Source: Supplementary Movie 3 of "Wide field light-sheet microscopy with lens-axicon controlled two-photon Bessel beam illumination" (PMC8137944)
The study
The authors build a two-photon light-sheet microscope with a long, thin Bessel beam of adjustable length, and test it on living medaka fish (Oryzias latipes), from embryos to juveniles.

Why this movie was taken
It tests fast 3D recording of a whole living embryo, with the stage moving continuously and images taken in both directions along z. A transparent-strain (See-Through II) embryo, about 1 day post fertilization, had been injected at the one-cell stage with a plasmid encoding the calcium sensor GCaMP6f (brighter when calcium rises). It was dechorionated and held in medium inside an agarose gel cage, so that its movements were not blocked. Single panel: a 3D rendering in false colour, apparently dark blue (low) to white (high); no colour key is shown. The thin straight lines appear to be the rendering's grid. Volumes were taken in 20 µm steps (20 ms per slice) every 4 s; the printed clock runs 0 to 900 s. Scale bar 200 µm.

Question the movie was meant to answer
Where and when does the calcium signal change in the embryo over time?

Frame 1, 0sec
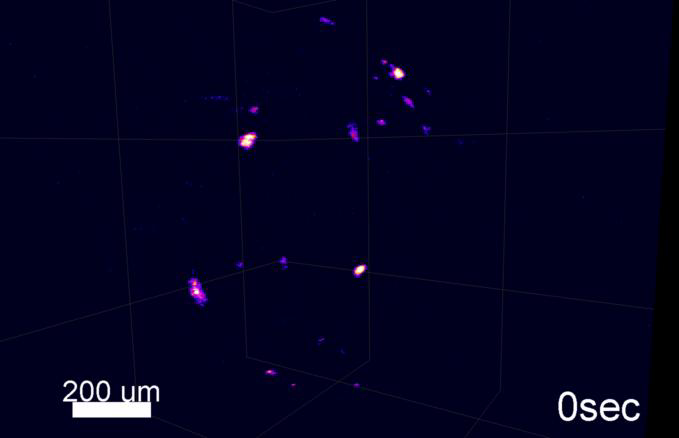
The embryo is a medaka about one day after fertilization, a stage when, in this species, the blastoderm is spreading over or has just enclosed the large yolk cell and the body axis is forming. Its surface is covered by a thin, flat enveloping layer, with motile deep cells beneath and a yolk syncytial layer against the yolk. Such cells keep cytosolic calcium low by pumping it out or into the ER, then release it briefly through ER channels or admit it across the plasma membrane; these rises can drive contraction, adhesion changes and secretion. In other work, medaka blastoderms show rhythmic contractions linked to calcium waves. GCaMP6f brightens when calcium binds its calmodulin domain, so repeated volumes can reveal which cells signal, and whether neighbours follow.

Here only some twenty scattered sites glow, across nearly a millimetre, as expected if injected plasmid was inherited and expressed mosaically; silent regions may simply lack sensor. A few compact sites about 30–50 µm across are intense, while one longer, uneven patch could be a large flat cell or a small cluster. Cell type cannot be identified. Nor can one frame separate high calcium from abundant sensor: only changes at the same site will tell.

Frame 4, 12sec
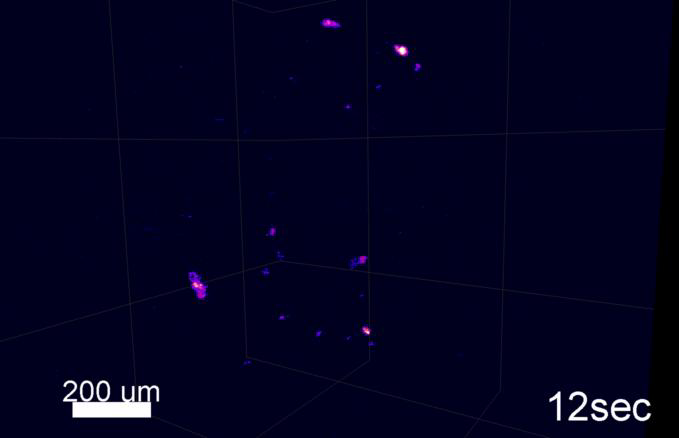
Individual cells are now raising and lowering calcium out of step, which loss of sensor cannot explain. The intense cell at the left flank of the field falls to near background within 4 s, leaving only a faint spot close by, while another strong site fades by 12 s and the uppermost one brightens. Probably ER and plasma-membrane pumps are clearing brief pulses in some cells as channels open in others. The elongated patch stays bright, through either sustained calcium or abundant sensor.

In the lower part, two sites about 105 µm apart are both brightest at 4 s and then fade, and a third, almost 120 µm farther along, is brightest at 12 s. Because the first two peak in the same volume, no relay can be read from them; independent flashes explain the row equally well.

Several sites also shift the same way between 0 and 4 s, from about 20 to 50 µm, then slow. Unequal shifts suit tissue contraction, though the unrestrained embryo may simply have rotated.

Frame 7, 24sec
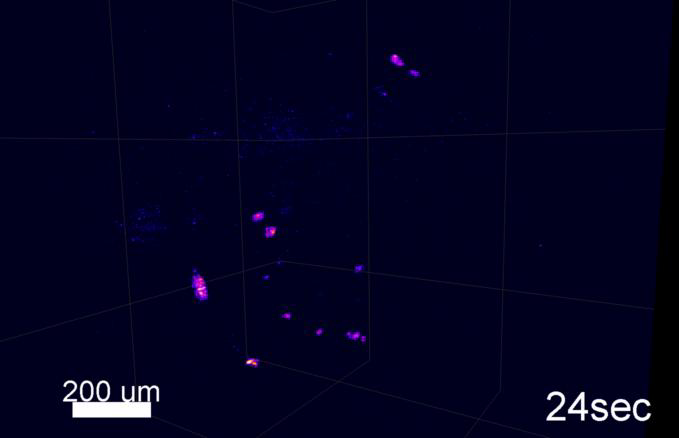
Calcium pulses continue asynchronously, and their durations differ. The central cell brightens at 16 s and is still high at 24 s, by which time a neighbour about 50 µm away, undetectable at 20 s, has switched on. This could be cell-to-cell spread, for example by a messenger through gap junctions, but one pair cannot show it.

The lower cells argue against a simple one-way relay. The far cell of the row, already bright at 12 s, stays high through 20 s, whereas the cell before it peaks only at 20 s and dims within 4 s. Another cell nearer the lower edge switches on at 16 s and is still bright at 24 s, perhaps because its calcium release or entry is still outpacing its pumps.

The uppermost cell fades as it shifts about 50 µm toward the centre, and its neighbour moves less, while the lower cells and the persistent elongated patch hardly move. Such uneven motion suits local contraction, though rotation in depth remains possible.

Two faint, broad, speckled areas also emerge. They may be weakly expressing tissue with rising calcium, or signal brought into view by movement.

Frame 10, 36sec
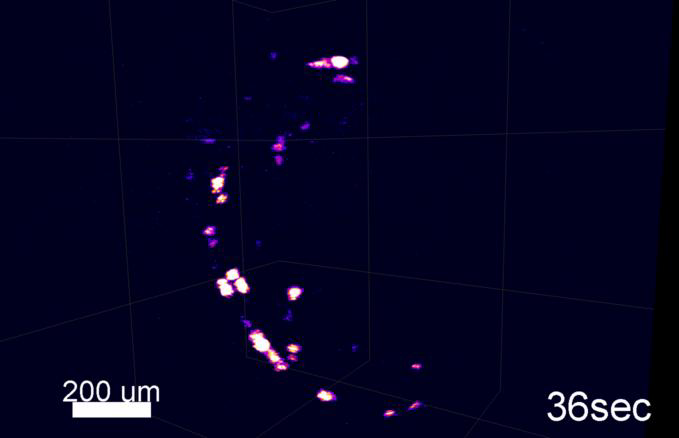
Cells along the left flank now enter a loosely synchronised high-calcium state, unlike the scattered pulses before. At 28 s the elongated patch brightens in place and faint sites appear above it; by 32 s many cells along about 600 µm of flank saturate. Movement may have brought some into view, but the uppermost cell, trackable beside its companion, also brightens to 36 s, supporting real calcium rises. Onset within roughly 4–8 s seems too fast for one typical calcium wave of tens of µm/s. A shared stretch or electrical trigger is my guess.

Recovery is uneven: upper-flank cells dim by 36 s, while the lower strip and a compact cluster stay high, probably because release or entry still outpaces their pumps.

The main displacement falls between 28 and 32 s, when many cells can no longer be matched. Upper cells shift leftward, and upper-flank signal then appears lower, so whole-embryo rotation now deserves more weight than I gave it; contraction may cause or accompany it.

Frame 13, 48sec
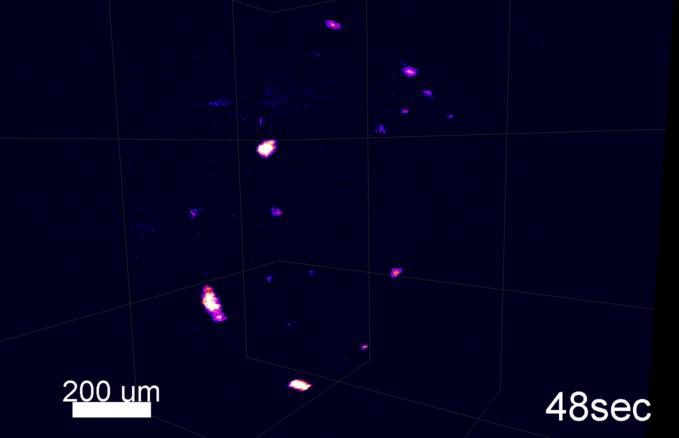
Most high-calcium cells now appear to be recovering, while a few stay elevated or rise. Two lower central cells can be followed as they fade from 40 to 48 s, and a third, farther out, stays strong until 44 s and then dims. An upper group on the side away from the flank runs later: several of its cells are still brightening at 44 s, about 12 s after the flank peaked, and have faded by 48 s, probably as pumps return calcium to the ER or expel it. The compact cell on the upper left flank stays saturated throughout, and an elongated patch seen lower down at 44 s brightens by 48 s, so no embryo-wide switch-off occurs.

These cells move together, mostly rightward and upward, by tens of micrometres to over 100 µm per volume, while the bottom cell barely shifts after 44 s. That fits rotation of the unrestrained embryo, perhaps driven by rhythmic contraction, better than individual migration.

The earlier synchronised flank state now looks less secure: its bright strip disappears by 40 s, as other cells light up toward the centre, so rotation may have lined up cells along the curved flank.

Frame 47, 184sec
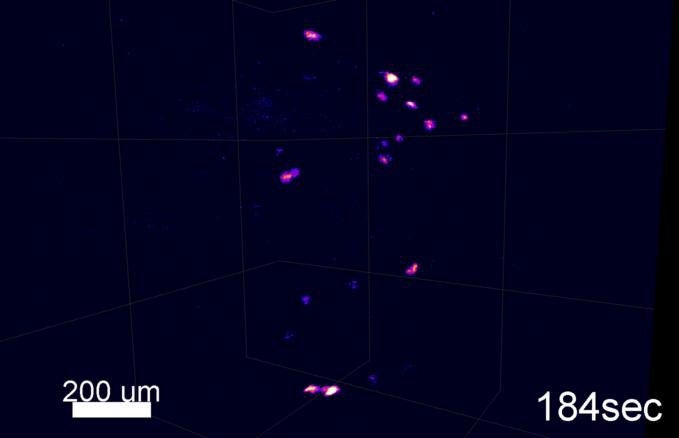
The embryo is repeating a reversible cycle in which calcium rises accompany tissue movement. Surges peak at about 80, 128 and 172–180 s, and the cell arrangement at 184 s nearly matches 136 s, while that at 144 s resembles 48 s, so a period near 48 s fits. The return of recognisable cells to similar positions argues against migration.

The cycle has a slow phase, with cells drifting modestly from 144 to 160 s, then a fast one. The flank tends to lead: in the latest surge an upper flank cell and the elongated patch brighten by 168 s, many flank cells saturate at 172 s, the lower edge is strongest at 176 s, and the far upper group lights last, about 8 s after the peak, before most cells dim at 184 s. A wave travelling from the flank is therefore possible, though movement may bring some cells into view.

This recurrence at about three periods strengthens the synchronised flank state I had doubted. In other work on medaka, calcium waves drive contraction of stellate cells beneath the enveloping layer; that probably happens here, with pumps then allowing relaxation. A saturated patch at 160 s, present in one volume only, could be a drifting particle and is weak evidence for unsynchronised signalling.

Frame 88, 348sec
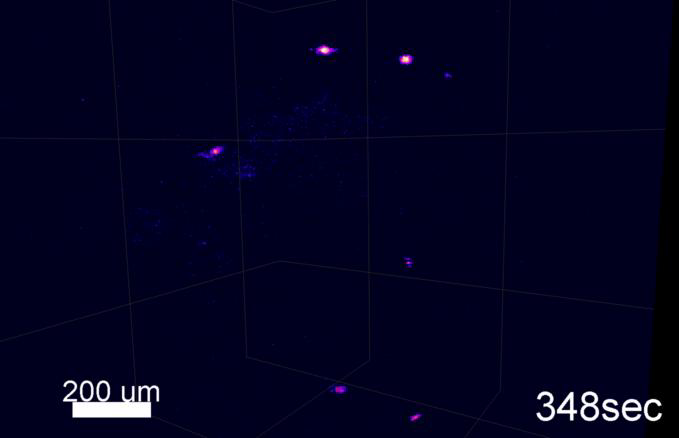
After surges at about 220–228 and 272 s, the embryo still alternates between a calcium surge with rapid movement and a quieter, slower state. The latest surge peaks at about 312–320 s, roughly 144 s after the one near 172 s, so three periods of about 48 s fit, with no clear loss of rhythm. It recruits less visible tissue than the earlier ones, because cells have turned away, sensor has bleached or fewer cells take part.

The order has also changed. At 216 s flank cells saturated 4 s before the lower edge. Now a lower cluster, active from 292 s, peaks at 304 s and is dark by 308 s, while single cells in the flank and centre brighten. Two central cells and the lower edge saturate by 312 s, flank cells only by 320 s, and the far upper group at about 324 s. This is no steady upward wave: the lower cluster pulses and recovers before the main surge, perhaps as a pacemaker.

From 336 to 348 s, the upper pair hardly moves and most of the lower tissue is quiet, so low calcium is likelier there than ongoing rotation. My guess is that channel recovery and ER refilling set this pause. The upper pair and a flank cell stay bright, so the pause is not embryo-wide.

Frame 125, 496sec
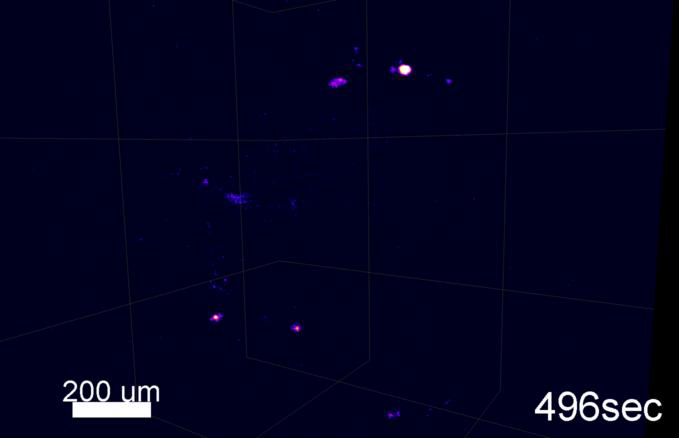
The embryo keeps its calcium-movement rhythm: surges come near 364 and 412 s, and the 456–464 s surge comes about 144 s after the last one described, again three periods of about 48 s. The cell arrangement at 496 s also largely matches 448 s, so the tissue is cycling, not being remodelled.

High calcium now concentrates in the lower tissue. One lower-flank cell is bright by 456 s and the lower-edge strip saturates at 460 s together with two lower-flank cells. These dim by 464 s while the strip stays high; at 468 s a flank cell slightly higher up saturates as the strip fades, and the far upper group lights in the same volume. The flank therefore tends to trail the lower edge, which fits delayed spread, although the dip at 464 s may come from movement.

Meanwhile the upper pair moves roughly 150–220 µm toward the active region and returns by about 480 s. Lower-flank cells shift the same way, favouring contraction-driven rotation, then elastic recoil, over local pulling alone.

By 496 s two lower cells brighten almost in place during the quiet phase. Calcium can therefore rise before fast movement, perhaps priming the next contraction.

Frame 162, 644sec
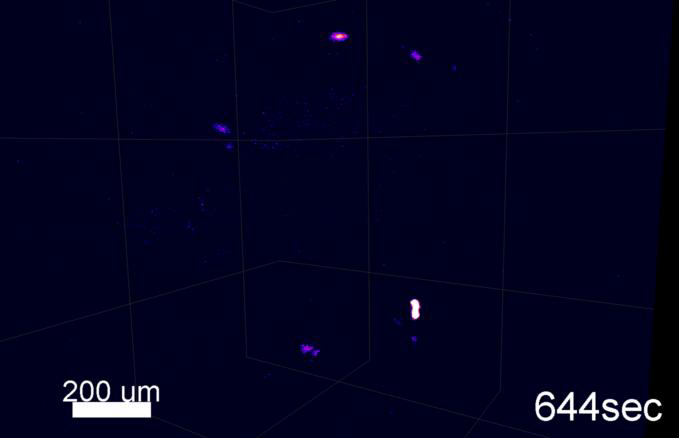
The embryo keeps its rhythm, with a surge at about 600 s, again three periods of about 48 s after the one near 456 s. The lower-edge cells lead: they are already high at 596 s, and their strip saturates at 600 s, when higher cells on both sides glow only weakly. The flank cells peak at about 608 s and a chain of far upper cells at 612 s, and most have dimmed by 616 s. That order suits spread away from the lower edge, or staggered recruitment, as tissue movement still blurs the path.

One elongated lower cell, or tight pair, shows as a faint spot at 588 s, saturates in place by 592 s, before the strip, and stays saturated through surge and pause. A sudden rise in a nearly still cell favours real calcium entry or release over sensor rotating into view. Slow clearance or membrane damage could then hold it high, and saturation would hide any pulses.

The uppermost cell sinks about 70 µm between 592 and 604 s, then rises about 100 µm by 624 s and holds. Although 640 s matches the phase of 496 s, upper-cell positions differ by roughly 50–115 µm, so the embryo has probably turned slightly, and recoil is not exact over many cycles.

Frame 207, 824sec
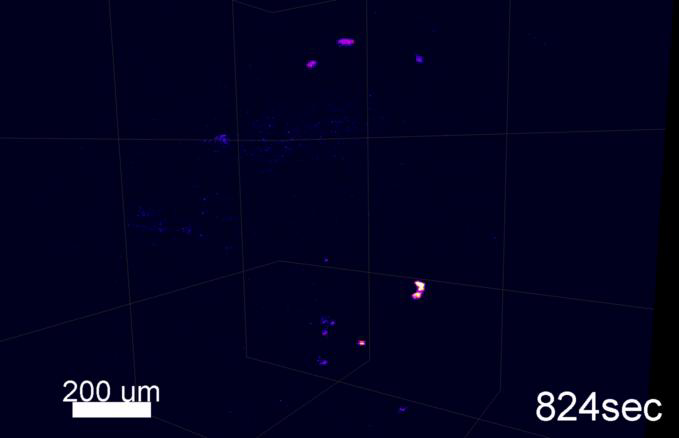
The embryo keeps its rhythm through surges near 652, 704, 756 and 800–804 s, the last about four periods of 48–50 s after the one near 600 s. A lower cell pulses ahead of several surges: it saturates at 696, 744 and 792 s, 4–8 s before the lower-edge strip, and at 796 s it is nearly dark again although neighbours have hardly moved. The strip follows by 800 s with scattered cells above it, then flank cells by 808 s and far upper cells by 812 s. By 816 s most have dimmed as tissue shifts. This repeated early pulse suits a local pacemaker, though movement still prevents proof of a wave.

The elongated lower cell, or pair, is no longer constantly saturated: it dims from about 684 s, is faint around 740–752 s, recovers by 764 s, dims almost in place again from 784 to 800 s, then saturates by 808 s. I therefore retract the suggestion of damage; it probably carries abundant sensor and still clears calcium.

An intense round body beside the upper cells at 776–796 s should not be read as signalling. It jumps some 45–55 µm within 4 s while a neighbouring cell shifts only a few micrometres, and disappears and returns, so it is probably a drifting fluorescent particle.

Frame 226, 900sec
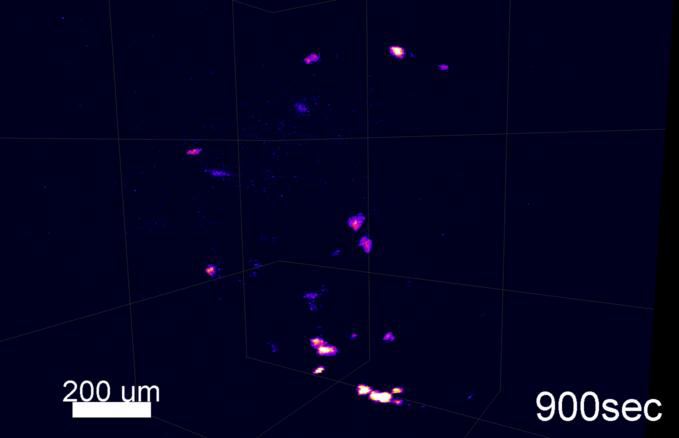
The embryo completes one more cycle and ends the recording in a new surge: the cell arrangement at 900 s closely matches 852 s, so the 48 s period has held for about 18 cycles without obvious loss.

Recruitment order changes, however. Before the 852 s surge, a lower cell cluster pulses alone at 844 s and dims at 848 s as the lower-edge strip saturates; at 852 s the cluster and strip are both high while the left flank cells are faint. Those peak at 856 s, and far upper cells light at 860 s. Before the 900 s surge, one flank cell is on by 892 s and two by 896 s, with the lower cluster, while the strip is still weak; it saturates 4 s later. More than one region can therefore probably lead, as in a coupled excitable sheet, though 4 s sampling may hide the origin.

Between 888 and 896 s, the lower cluster and an upper cell brighten with little displacement, whereas large shifts come after the 852–856 s peak. Rotation alone cannot explain this. Calcium probably triggers contraction, then clears to allow recoil, but nothing here tests that causal link.

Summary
In this medaka embryo of about one day, scattered cells expressing GCaMP6f repeatedly raise and clear calcium while the labelled tissue moves back and forth. Individual cells flash out of step from 0 to 24 s. At 28–32 s many cells along one flank become bright together, most dim by 48 s, and the tissue shifts by tens of micrometres to over 100 µm. Nineteen such surges follow one another, from 32 s to the one under way at 900 s, about 48 s apart, with no loss of rhythm. The first six surges are strongest along the flank, which tends to lead the lower edge by about 4 s. From about 316 s the surges light roughly half to two thirds as much tissue, mostly along the lower edge, and the flank often trails by 4–8 s. In nearly every cycle far upper cells light last, typically about 8 s after the peak. On the kymograph, the elongated flank patch returns three times at the 48 s interval before about 180 s, though a fixed line mixes calcium with movement. Cells return to recognisable positions, so the tissue cycles rather than migrates, but recoil is inexact and the embryo probably turns slowly. Channels probably release or admit calcium, contraction follows, and pumps restore rest, as in the rhythmic contractions described in other medaka work.

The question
Partly answered. Calcium changes in scattered cells throughout the labelled tissue, most strongly along the flank at first and along the lower edge later. Timing is clearer than place: surges recur about every 48 s, for example at 28–36, 168–180, 312–320, 456–464, 596–608 and 852–856 s, with separate flashes between them. Changes in nearly still cells (16–24, 588–592, 792–796 and 888–896 s) are the best evidence of real calcium changes. During fast movement, cells entering view or shifting cannot be separated from calcium changes, and slow turning may explain part of the shift from flank to lower edge. A few intense round bodies that appear for a single volume or jump independently of the tissue, such as those at 272, 484, 492 and 776–796 s, are probably drifting particles and should not be counted as cells. Mosaic sensor, saturation, 4 s volumes and no structural marker leave cell type, anatomical position, calcium amount and wave path unresolved.

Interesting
First, calcium can rise before fast movement (496 and 888–896 s), and averaged over the surges upper cells move fastest in the 4 s after the calcium peak. This suggests that calcium triggers contraction. I am moderately confident of the order but not of the cause, since movement itself alters which cells are seen. Image GCaMP with a calcium-insensitive membrane marker at one volume per second or faster, then block myosin: calcium pulses should persist if they are upstream.

Second, the order of recruitment changes: the flank tends to lead early, the lower edge leads most surges from about 316 s, and two flank cells brighten before the strip at 896 s. This could mean a coupled sheet with several possible pacemakers, or an embryo that has turned. Confidence is low, because sampling is slow and mosaic. Express the sensor uniformly, hold the embryo still, map onset times over many cycles, and block gap junctions.

Third, a lower cell or cluster pulses by itself 4–8 s before several surges (304, 696, 744, 792 and 844 s) and can be dark again before the lower edge saturates. It could be a local pacemaker or simply an easily excited neighbour. Confidence is moderate for the early pulse and low for its role. Ablate or silence that cell with light, and see whether the next surge is delayed or starts elsewhere.

